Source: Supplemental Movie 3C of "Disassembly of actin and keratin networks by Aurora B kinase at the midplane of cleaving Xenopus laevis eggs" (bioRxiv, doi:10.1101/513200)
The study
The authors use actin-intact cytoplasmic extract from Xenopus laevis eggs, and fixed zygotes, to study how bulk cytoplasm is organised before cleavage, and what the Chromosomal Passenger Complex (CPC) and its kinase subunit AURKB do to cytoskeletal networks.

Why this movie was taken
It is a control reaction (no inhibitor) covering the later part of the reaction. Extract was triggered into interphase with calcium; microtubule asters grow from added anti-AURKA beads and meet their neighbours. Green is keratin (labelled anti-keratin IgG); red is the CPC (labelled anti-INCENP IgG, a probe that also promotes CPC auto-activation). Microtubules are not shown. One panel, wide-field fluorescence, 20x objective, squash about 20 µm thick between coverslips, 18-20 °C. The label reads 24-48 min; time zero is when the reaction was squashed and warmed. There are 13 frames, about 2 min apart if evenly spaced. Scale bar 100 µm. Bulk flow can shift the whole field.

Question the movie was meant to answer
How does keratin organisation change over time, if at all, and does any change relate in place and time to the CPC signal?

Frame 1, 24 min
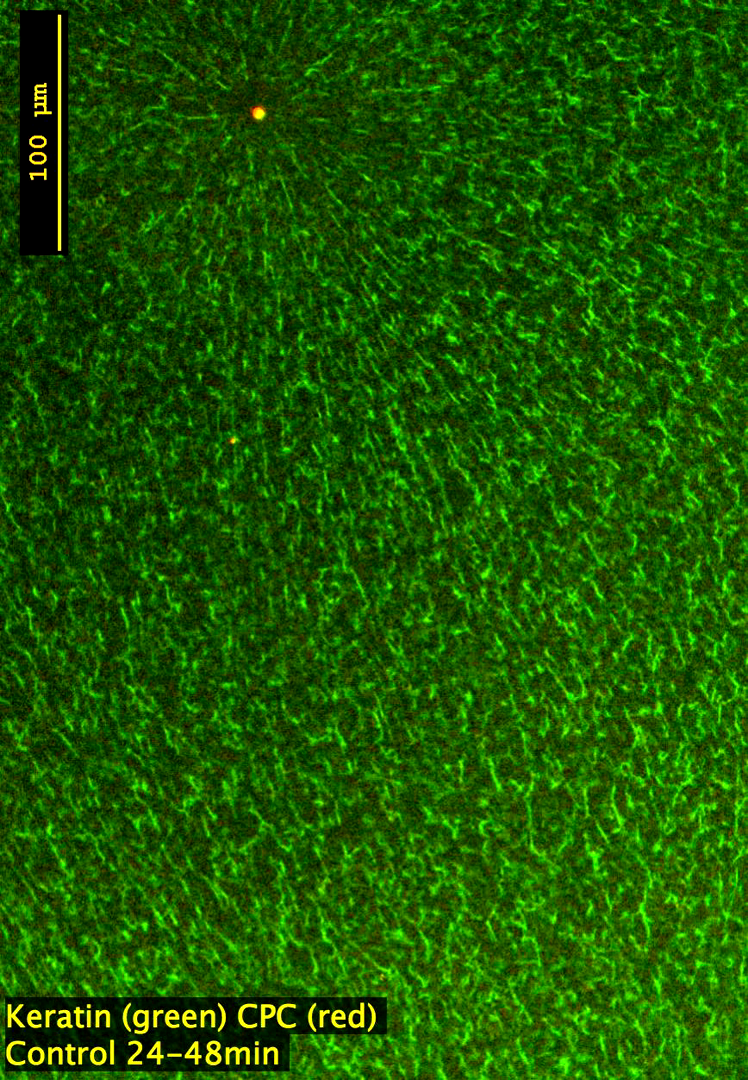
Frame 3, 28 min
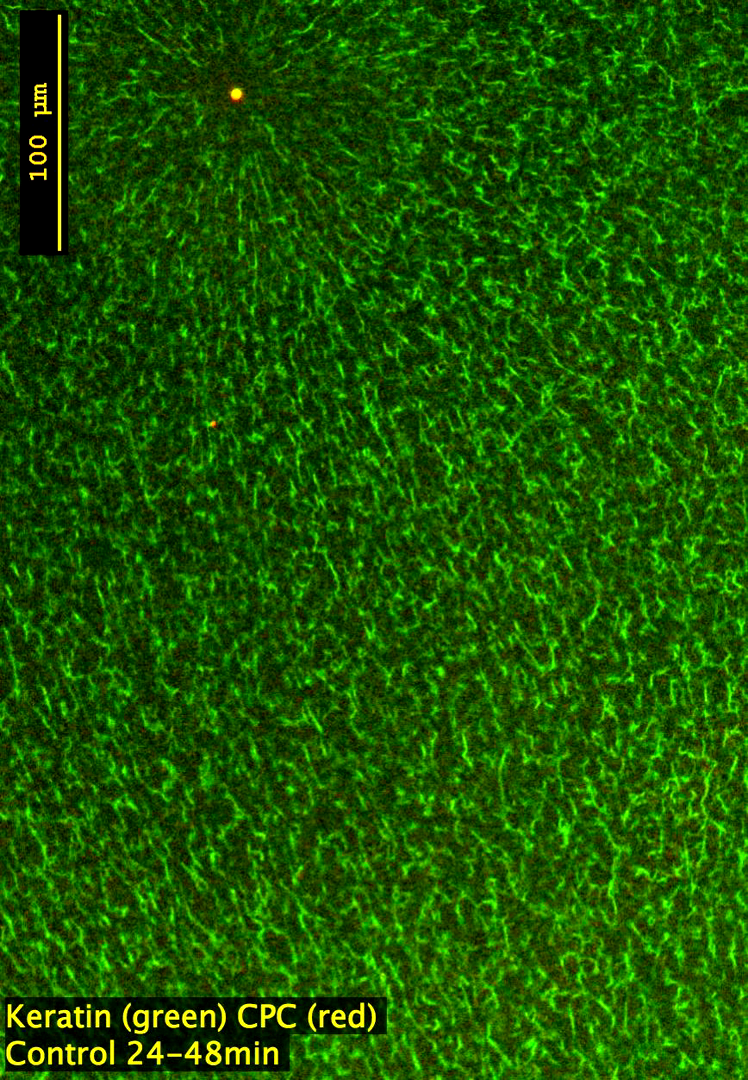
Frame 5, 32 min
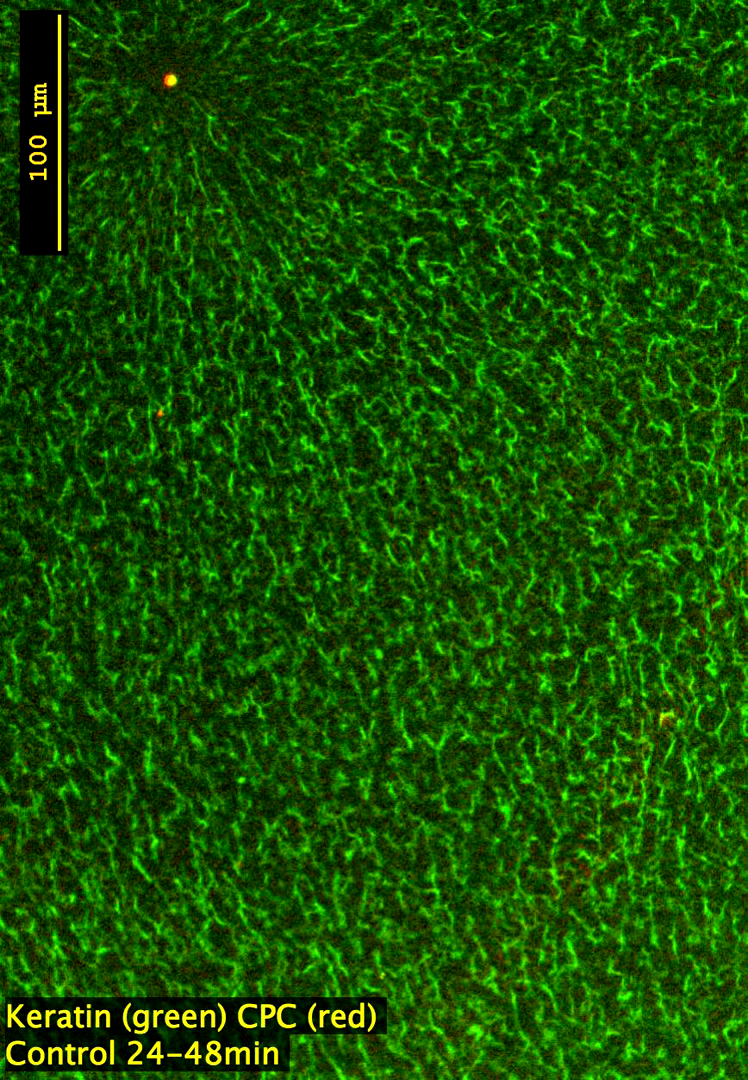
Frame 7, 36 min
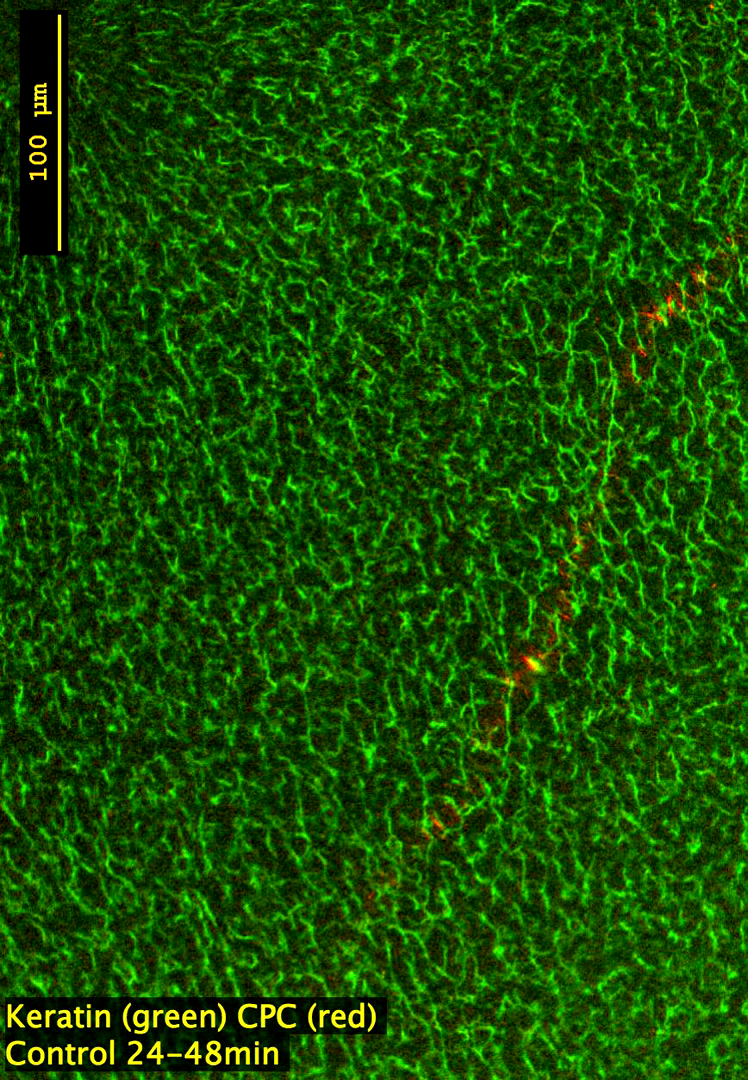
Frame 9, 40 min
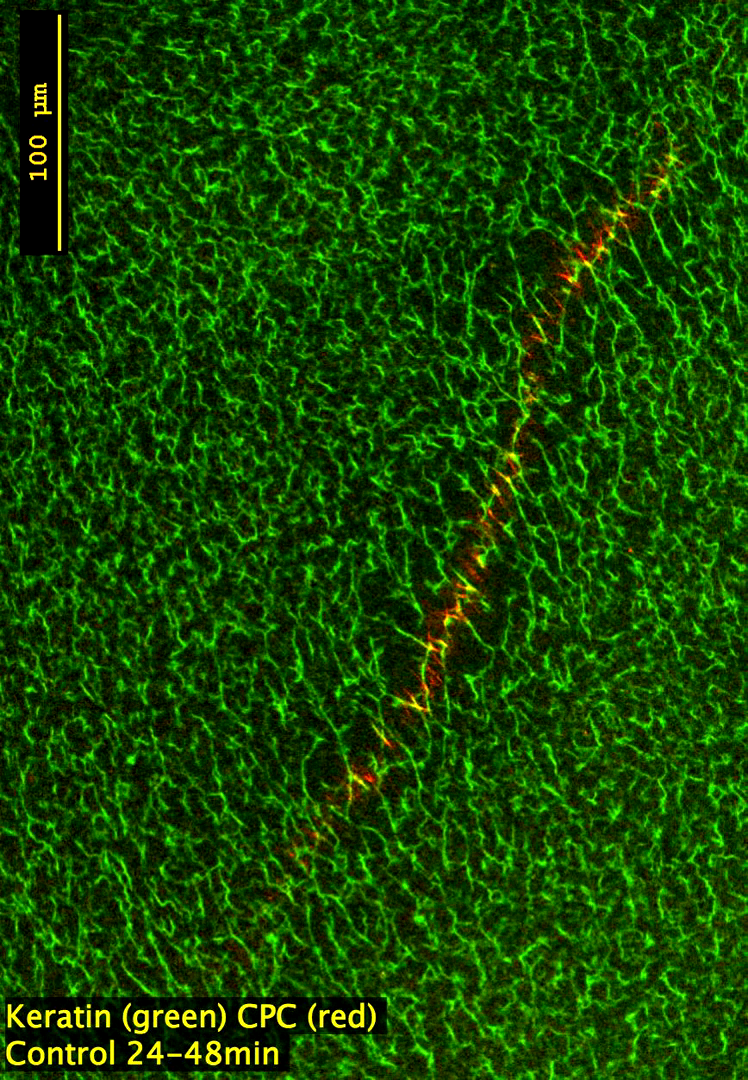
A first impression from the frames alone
Long keratin strands lie along the interaction zone before CPC fills it. Seen: at 34-36 min a long keratin strand follows the coming line in the stretch where CPC is still missing, and CPC covers it by 38-40 min. Similar long, line-parallel strands appear near the far edge at about 26-32 min, when CPC is absent or barely visible, but these early ones are less certain. Most keratin around the bead starts out radial, so strands lying across that direction are unexpected. Inference: where the asters meet, keratin may be swept together, compressed or released from radial guidance, so keratin may mark the boundary before CPC does. The strand could also become the source of the later knots. The notes mention it only as evidence that no gap existed yet.

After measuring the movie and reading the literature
Keratin strand on aster boundary; CPC mostly there
In one boundary, a long keratin strand really does lie along a steep stretch of the line where two microtubule asters meet, but CPC is already faintly detectable along most of it when it first comes into view, so the movie does not show that keratin marks the boundary first.

What could not be tested comes first. Microtubules are not shown, the steep stretch enters the field only at frames 5-6, and there is one boundary, so cause and true first appearance there stay open.

When two microtubule asters meet in frog egg extract, CPC collects on the meeting line and keratin there dissolves. The first reader saw a long keratin strand along that line where CPC seemed absent, and proposed that keratin marks the boundary first.

The strand exists. In frames 6 and 7 it is the strongest long straight ridge in the field, within 10 px (4 µm) and 9 degrees of the back-tracked line. In the middle steep stretch keratin is more parallel to the line than every control strip in 4 of 5 frames, returning to control level by frame 9. Over the whole line this holds in only 6 of 20 stretch-by-frame measurements, and extra keratin brightness in 3 of 20.

The proposed order is not supported. CPC signal corrected for keratin exceeds every control strip in 20 of 20 measurements, from frame 2 in the low stretch. The reader was right that CPC is faint on the strand: pooled it is 4.3 against a control maximum of 1.9 in frame 6, but 2 of 8 short bins do not exceed controls, so a local lead over a few micrometres is not excluded. The supposed early strands lie in a different stretch, with no clear alignment and with CPC already raised.

Nor is keratin squeezed onto the line: the two sides move apart in 6 of 6 intervals from frame 3. Many long strands elsewhere are near vertical too, so they match the line mainly where it is steep.

What recurs is mild enrichment, at one measured boundary in each of two other movies. In Movie 3A keratin and CPC rise on the line together. In Movie 4, where barasertib removes the CPC line, keratin contrast peaks at the boundary, though brightness barely does and fibres are not clearly parallel. The paper reports both accumulations and suggests kinesin transport. Its Fig 2B contains this strand uncommented; Fig 5A shows a keratin line in zygotes once CPC is strong. Line-parallel segments between later knots make the reader's idea that the strand feeds the knots plausible, but only by eye.

Best account: known transient accumulation, plus one bundle lying along a steep stretch by chance or weak ordering. Further limits are compressed, display-scaled video, an activating CPC probe and uncertain clock times. A decisive test would score keratin orientation on many boundaries, with and without barasertib, with microtubules imaged.

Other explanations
(1) Keratin marks the boundary before CPC (about 12%). Against: CPC above controls in 20 of 20 stretch-frames. Not excluded: the steep stretch is off-field before f5-6, and 2 of 8 short bins in f6 show no CPC above controls. Enrichment without a CPC line in barasertib shows CPC is not needed for it, not that keratin comes first.
(2) Strand swept together by convergence (about 5%). Against: the sides move apart in 6 of 6 intervals starting f3-f8 (normal displacement left/right at 60 px: f3 -24.2/-19.3, f4 -37.9/-32.4, f5 -53.8/-47.1, f6 -98.8/-88.0, f7 -65.5/-57.9, f8 -39.0/-31.3). For: f2 closes by 0.9 px, but on 2 right-hand points. Earlier convergence is untested.
(3) Slip along the boundary aligns keratin (about 8%). For: 5-14 px per interval across 120 px in f3-f6. Against: with divergence it should stretch filaments obliquely across the line. Not modelled.
(4) True parallel ordering where radial microtubule guidance ends (about 15%). For: middle stretch 4 of 5 frames. Against: upper 0 of 3, low 1 of 8; Movie 4 S at the line only -0.08 to +0.06. Microtubules are not shown in this movie, so guidance is untested.
(5) Red is only keratin bleed-through: bleed is real (slope 0.22-0.34), but strand red exceeds that of equally bright keratin and is raised beside it. Against my rejection: in f7 dim pixels pass in 1 of 4 bins of points 58-75, and in a check the f5 middle bright-pixel test is not significant (p=0.20).

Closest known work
Nearest: the source preprint 10.1101/513200 (opened). Same: this movie, transient keratin accumulation on boundary lines, slight enrichment with AURKB inhibited. Left as new: only that in one boundary a keratin bundle lies parallel to the line in the steep stretches before clearing. PMC13640693 (opened, keyword passages): keratin reorganises at the midplane leaving a thin central layer of aggregates; single filaments not resolved. PMC7759381 (opened, keyword passages): keratin moves with the aster gel; no boundary strands in the passages read. PMC12516129: only the abstract opening seen. Searches: checks.

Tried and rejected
Phase correlation failed on a software argument; template matching used. A 70-px search failed at 6->7 and was widened. Field-wide translated controls made the low stretch look aligned (f2-5 p<=0.015) and keratin enriched (p 0.001-0.05); many come from nearer the bead, where keratin is radial and dimmer, and parallel-offset controls mostly removed this. Gap-stretch S is above controls in only 1 of 4 frames. The claim that CPC covers the whole strand in f6 was narrowed after short-bin tests. Scale-bar ridge hits (x=59) were ignored. Movie 3A line fit is unreliable in f3-4. Movie 4 lines were placed by hand on the keratin, so that enrichment is not a blind measurement.

